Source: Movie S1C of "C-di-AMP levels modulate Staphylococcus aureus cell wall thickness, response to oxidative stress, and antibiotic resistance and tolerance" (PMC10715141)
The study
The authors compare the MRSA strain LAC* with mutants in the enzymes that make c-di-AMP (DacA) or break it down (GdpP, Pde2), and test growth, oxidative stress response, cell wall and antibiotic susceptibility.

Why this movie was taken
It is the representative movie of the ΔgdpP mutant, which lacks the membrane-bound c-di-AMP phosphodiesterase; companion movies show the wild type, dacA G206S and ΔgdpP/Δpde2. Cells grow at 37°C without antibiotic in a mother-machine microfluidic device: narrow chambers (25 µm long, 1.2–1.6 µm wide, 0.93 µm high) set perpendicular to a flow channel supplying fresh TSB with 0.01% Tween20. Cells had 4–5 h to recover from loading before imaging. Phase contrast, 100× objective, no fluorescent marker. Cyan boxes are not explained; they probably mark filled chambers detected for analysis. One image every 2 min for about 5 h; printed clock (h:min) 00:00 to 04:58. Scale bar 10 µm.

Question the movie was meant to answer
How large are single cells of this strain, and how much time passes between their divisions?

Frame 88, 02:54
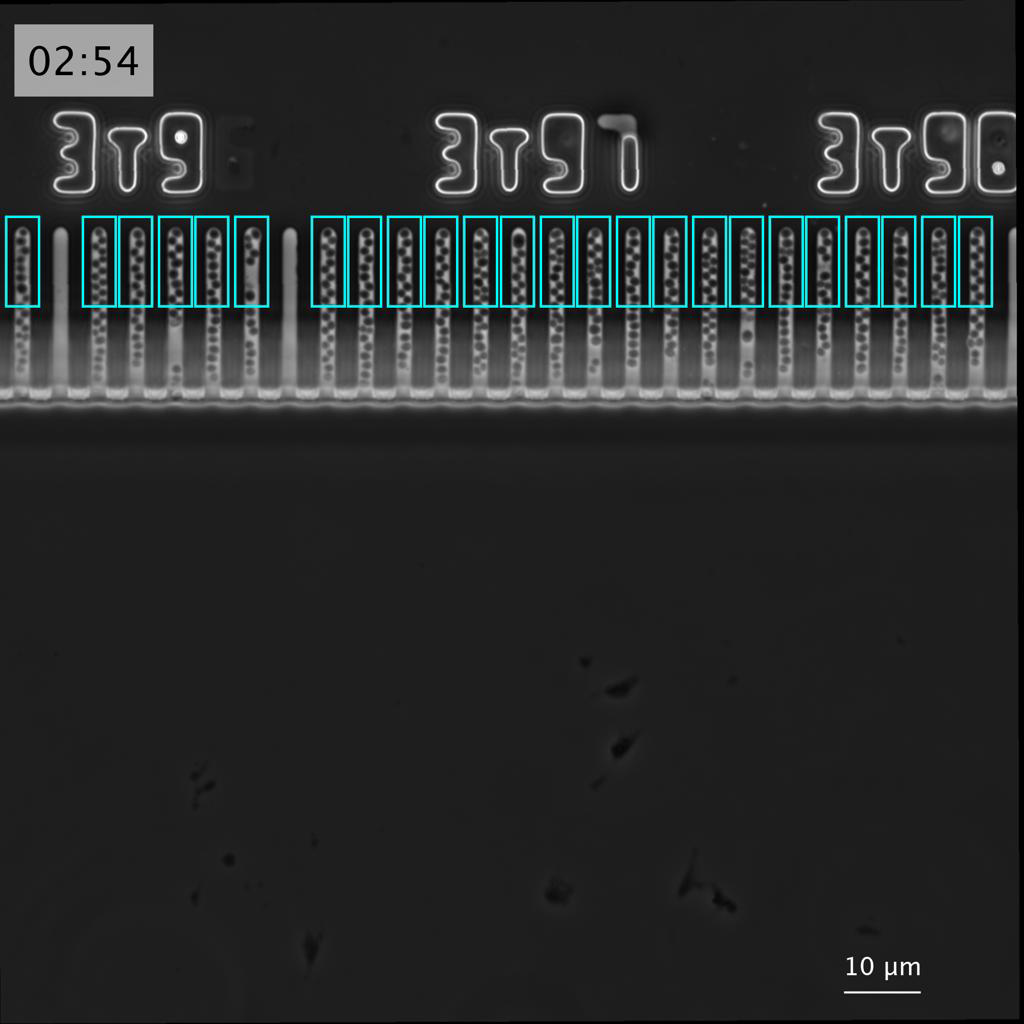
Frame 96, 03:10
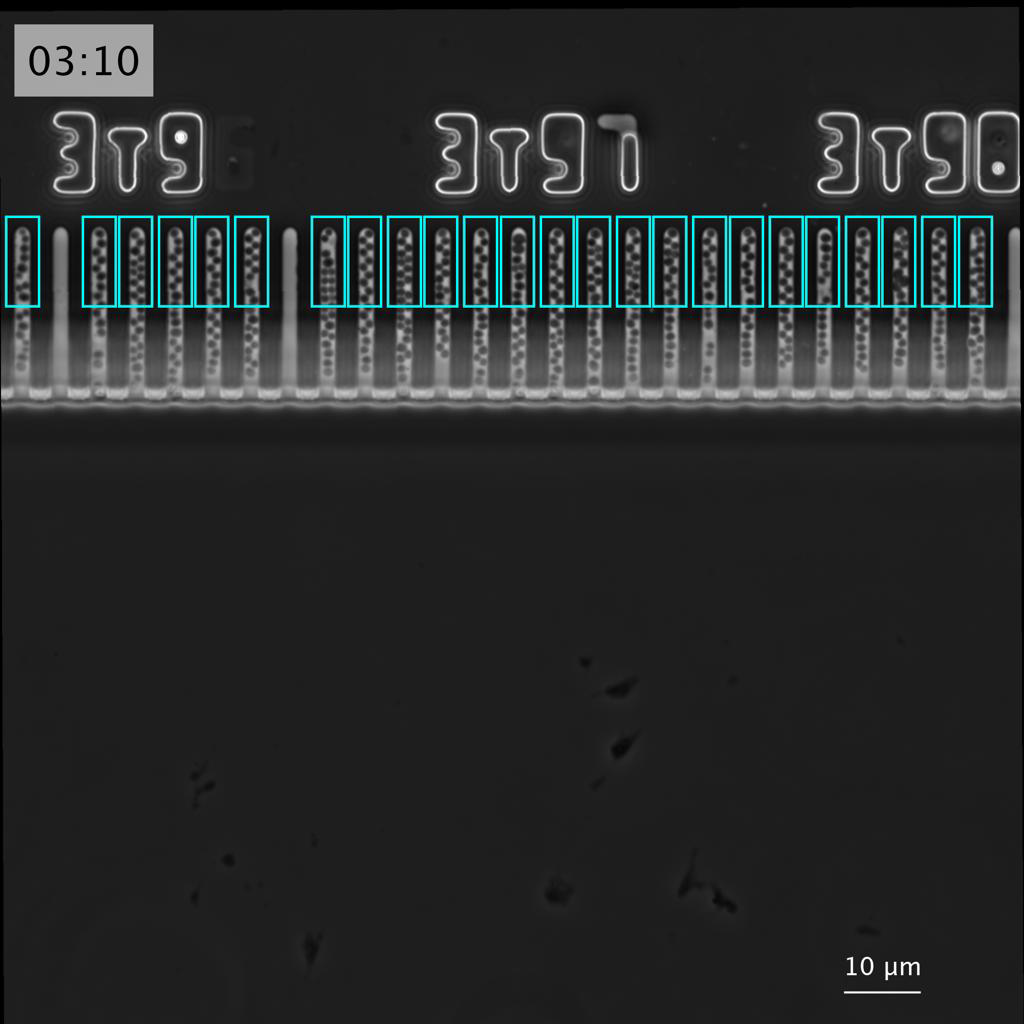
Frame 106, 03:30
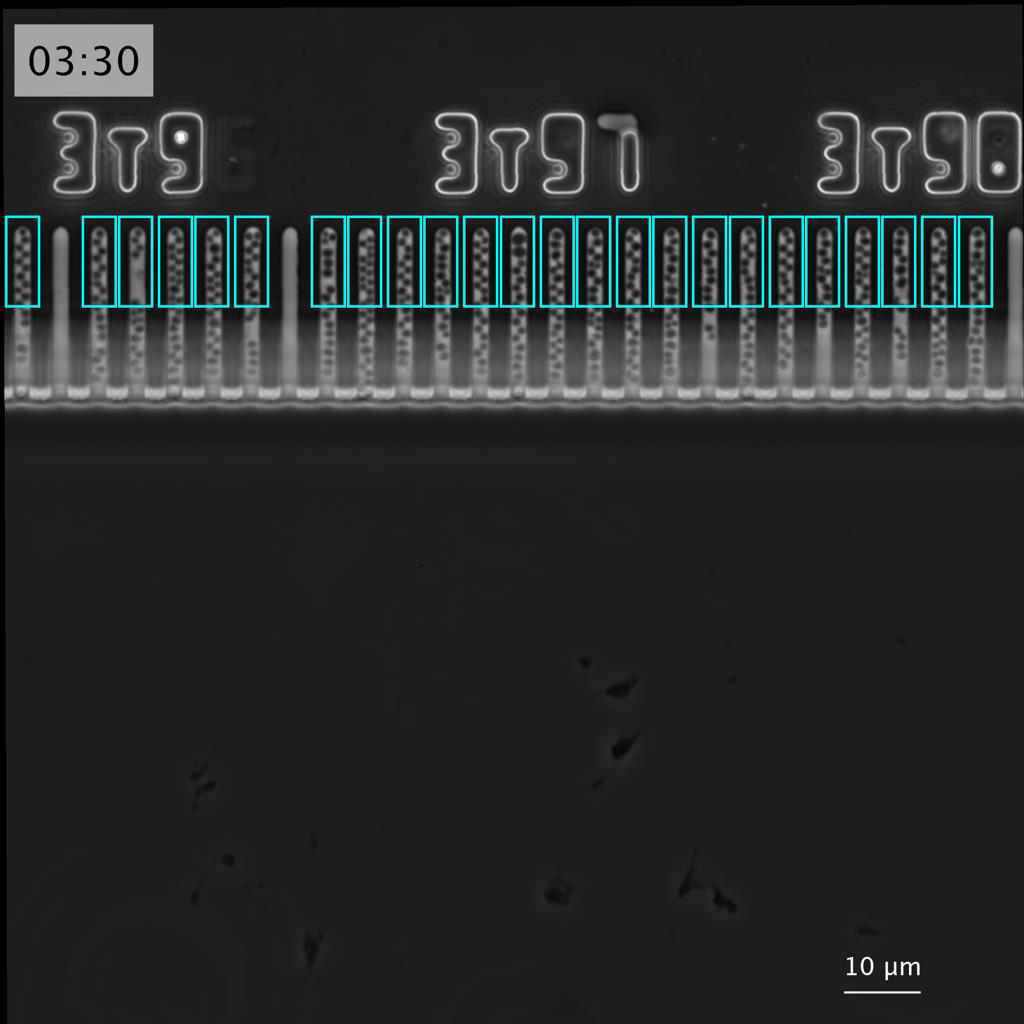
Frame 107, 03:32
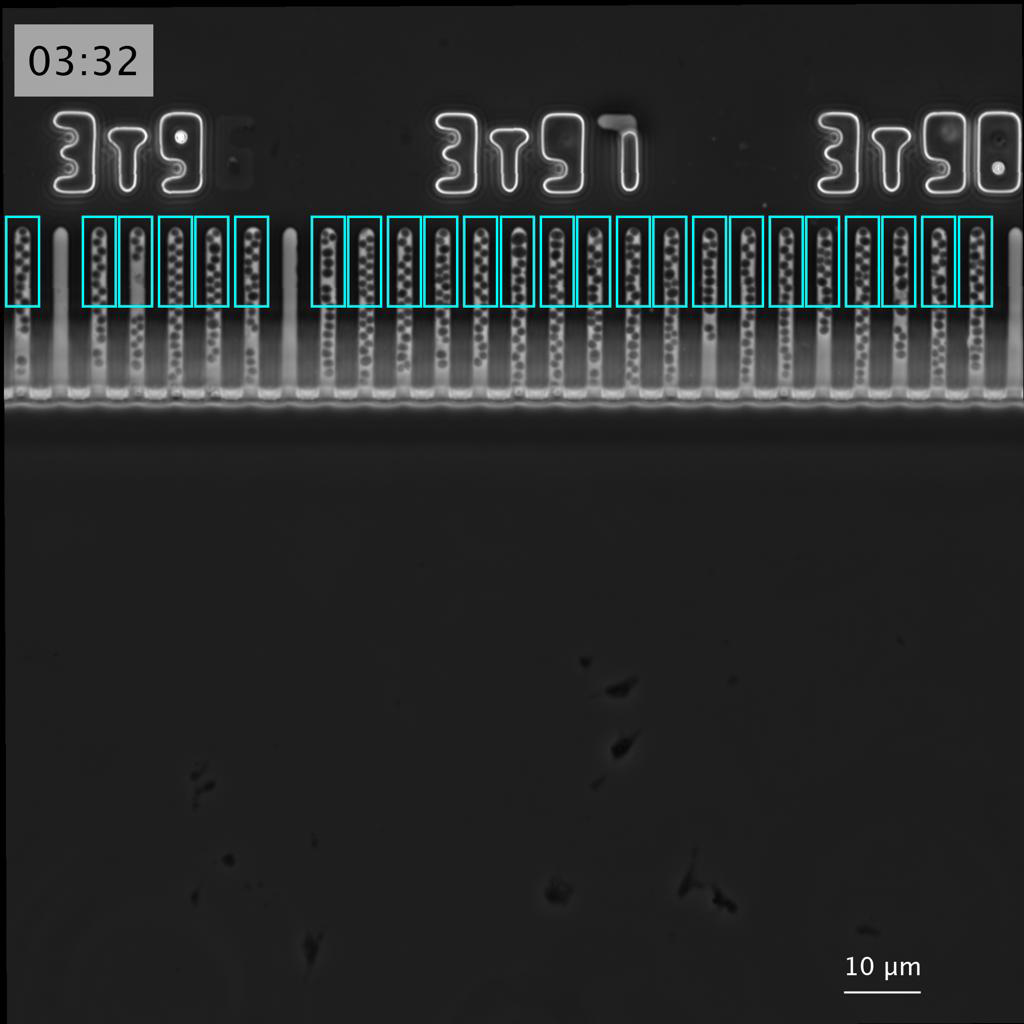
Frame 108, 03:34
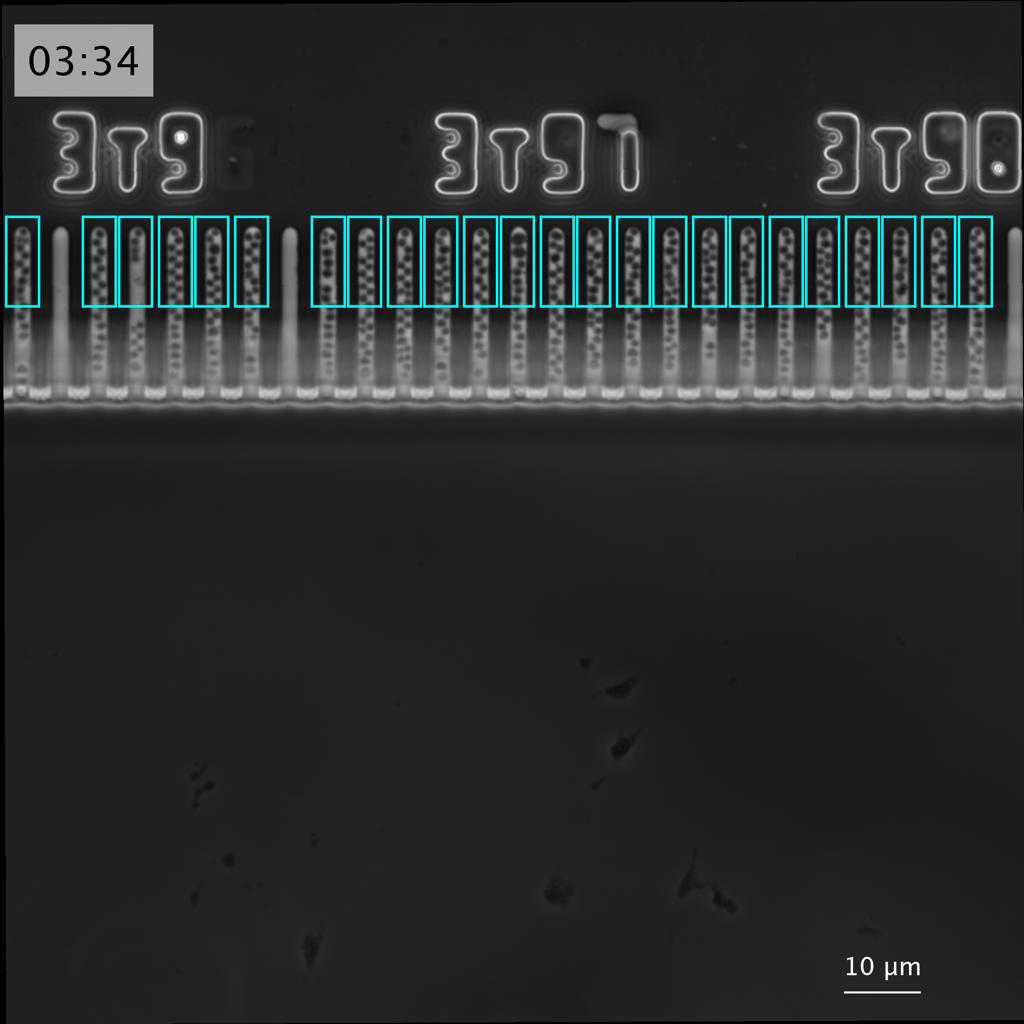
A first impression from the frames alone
A swollen, slow-cycling lineage keeps its large size through two divisions beside normal cells. Seen: a closed-end cell about 1.6 µm wide at 02:54 splits at about 03:06-03:10. Both daughters split at about 03:56-04:06, giving four chamber-wide cells (about 1.7 µm, later 1.8-2 µm) that stay whole until at least 04:52. Ordinary cells in the same chamber keep dividing. The cycle is near 50 min against about 26 min elsewhere, with the same medium and confinement. Known: size control of the adder type would bring an oversized cell back toward the mean within a few generations. Here width holds or rises. Inference: a heritable state (mutation, lasting envelope or division defect, or a c-di-AMP extreme) has shifted the size set point. It is one lineage in one movie.

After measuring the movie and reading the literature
A missed division begets a slow, oversized bacterial family
One ordinary Staphylococcus cell at the dead end of a narrow chamber missed a division, swelled until it filled the chamber, and left two generations of oversized, ever slower-growing descendants while normal neighbours in the same chamber kept dividing about every 27 minutes.

The decisive tests, namely cell height, septum staining, sequencing and release from confinement, cannot be run on these files, so the cause is open. What is seen is one lineage, in 1 of 24 chambers.

At the closed end of chamber x=519 cells had divided normally several times, most recently at about frame 60. The next cell went about 70 minutes without dividing, swelled to fill the chamber and split at frames 93-98. Its daughters split at frames 119 and 125. Of four chamber-wide granddaughters, one split at frame 148 and three were whole at the end. Small cells directly below divided every 26-28 minutes. Bright gaps separate the giants and focus was steady.

The first reader inferred a heritable change in size set point. The movie cannot decide this. The founder at first grew near normally: area doubled in 39 minutes, about 26 in volume if isotropic. The first fault therefore looks like a missed division. Growth then slowed: area doubled in 50, then 97 minutes, so no new steady state was reached. The giants also press on both walls, in a chamber 0.93 µm high, so their confinement is not that of their neighbours, and their width partly reports the chamber's.

Other strains cut both ways. Single sustained giants occur in 7 of 23 wild-type, 3 of 18 dacA G206S and 1 of 24 ΔgdpP/Δpde2 chambers, so they are not peculiar to ΔgdpP. Some were slow or stalled. But two grew fast up to about 2.0 µm, so size alone does not slow growth. And groups of three or more giants, relative to each strain's median, occurred in 0 of 65 other chambers. Confinement alone therefore does not explain this family. That rarity depends on the relative threshold; a common 1.75 µm cut-off does not single out this chamber.

I favour a missed division followed by confinement- or size-limited persistence at about 50%, and a heritable state at 20-25%. Deformed S. aureus is known to slow or stop dividing, and a maximum diameter for productive Z-rings has been proposed. Defective division initiation in ΔgdpP could contribute to onset.

The source paper plots large volumes and long generation times but, in the passages read, does not link them or mention the lineage. Its filter should drop giants that never divide. What remains new is small: one giant that kept dividing into giants for two rounds. Releasing such cells into wider chambers would separate the readings.

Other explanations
(1) Heritable lineage state (mutation, lasting envelope/division defect), about 20-25%. For: both daughters and all 4 granddaughters are large; cycles 50, 60, 58 min; the only multi-giant group by relative threshold. Against: all six share chamber-filling geometry; growth keeps slowing; only two full rounds of division; no genetic test.
(2) Stochastic division delay still relaxing, no confinement effect, about 12%. For: large outliers are plotted in every strain. Against: about 2 µm² added per daughter against a rough 0.8-0.9 for a normal cell (estimate); growth slows.
(3) c-di-AMP-linked division-initiation defect as specific cause of onset, about 5-8%. For: ΔgdpP accumulates non-dividing cells (PMC13532199). Against: single giants are commoner in WT by absolute size (7 of 23 vs 1 of 24).
(4) Artefact or unresolved pairs, <5%. Necks and gaps are resolved, focus steady; hidden internal septa cannot be excluded in phase contrast.

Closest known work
NEAREST: PMC13170230 (opened): deformed S. aureus in narrow channels divides slowly or not at all, independently of Z-ring assembly. Same: squeezed cocci slow down. Left as new: a spontaneous giant that keeps dividing into giants for two rounds (one lineage).
PMC3215724 (opened in part): enlarged ezrA mutants, FtsZ mislocalised more above 1.75 µm, maximum diameter for a productive Z-ring proposed. Differs: engineered mutant, population measurements; cells here of that size still divide.
PMC13532199 (opened in part): ΔgdpP accumulates non-dividing cells. Same mutation; no giant lineage in the passages read.
PMC3164647 (abstract opening only): c-di-AMP and cell size.
PMC6813450 (abstract opening only): adder in B. subtilis.

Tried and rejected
First segmentation run returned no output (probably timed out); rerun in a check. A solidity filter discarded most of the target (16 detections); inscribed-circle diameter recovers it (100). That measure saturates at 2.18 µm (mask width). Watershed merged some neighbours, so lengths use bright-gap positions. Came out against my reading: fast growth of two giants to about 2.0 µm, and 0 of 65 multi-giant groups elsewhere. The common 1.75 µm threshold does not single out this chamber. Rejected: drift, repeated frames, unresolved pairs, giants being specific to ΔgdpP. Searches showed no giant S. aureus lineage among titles and openings seen.

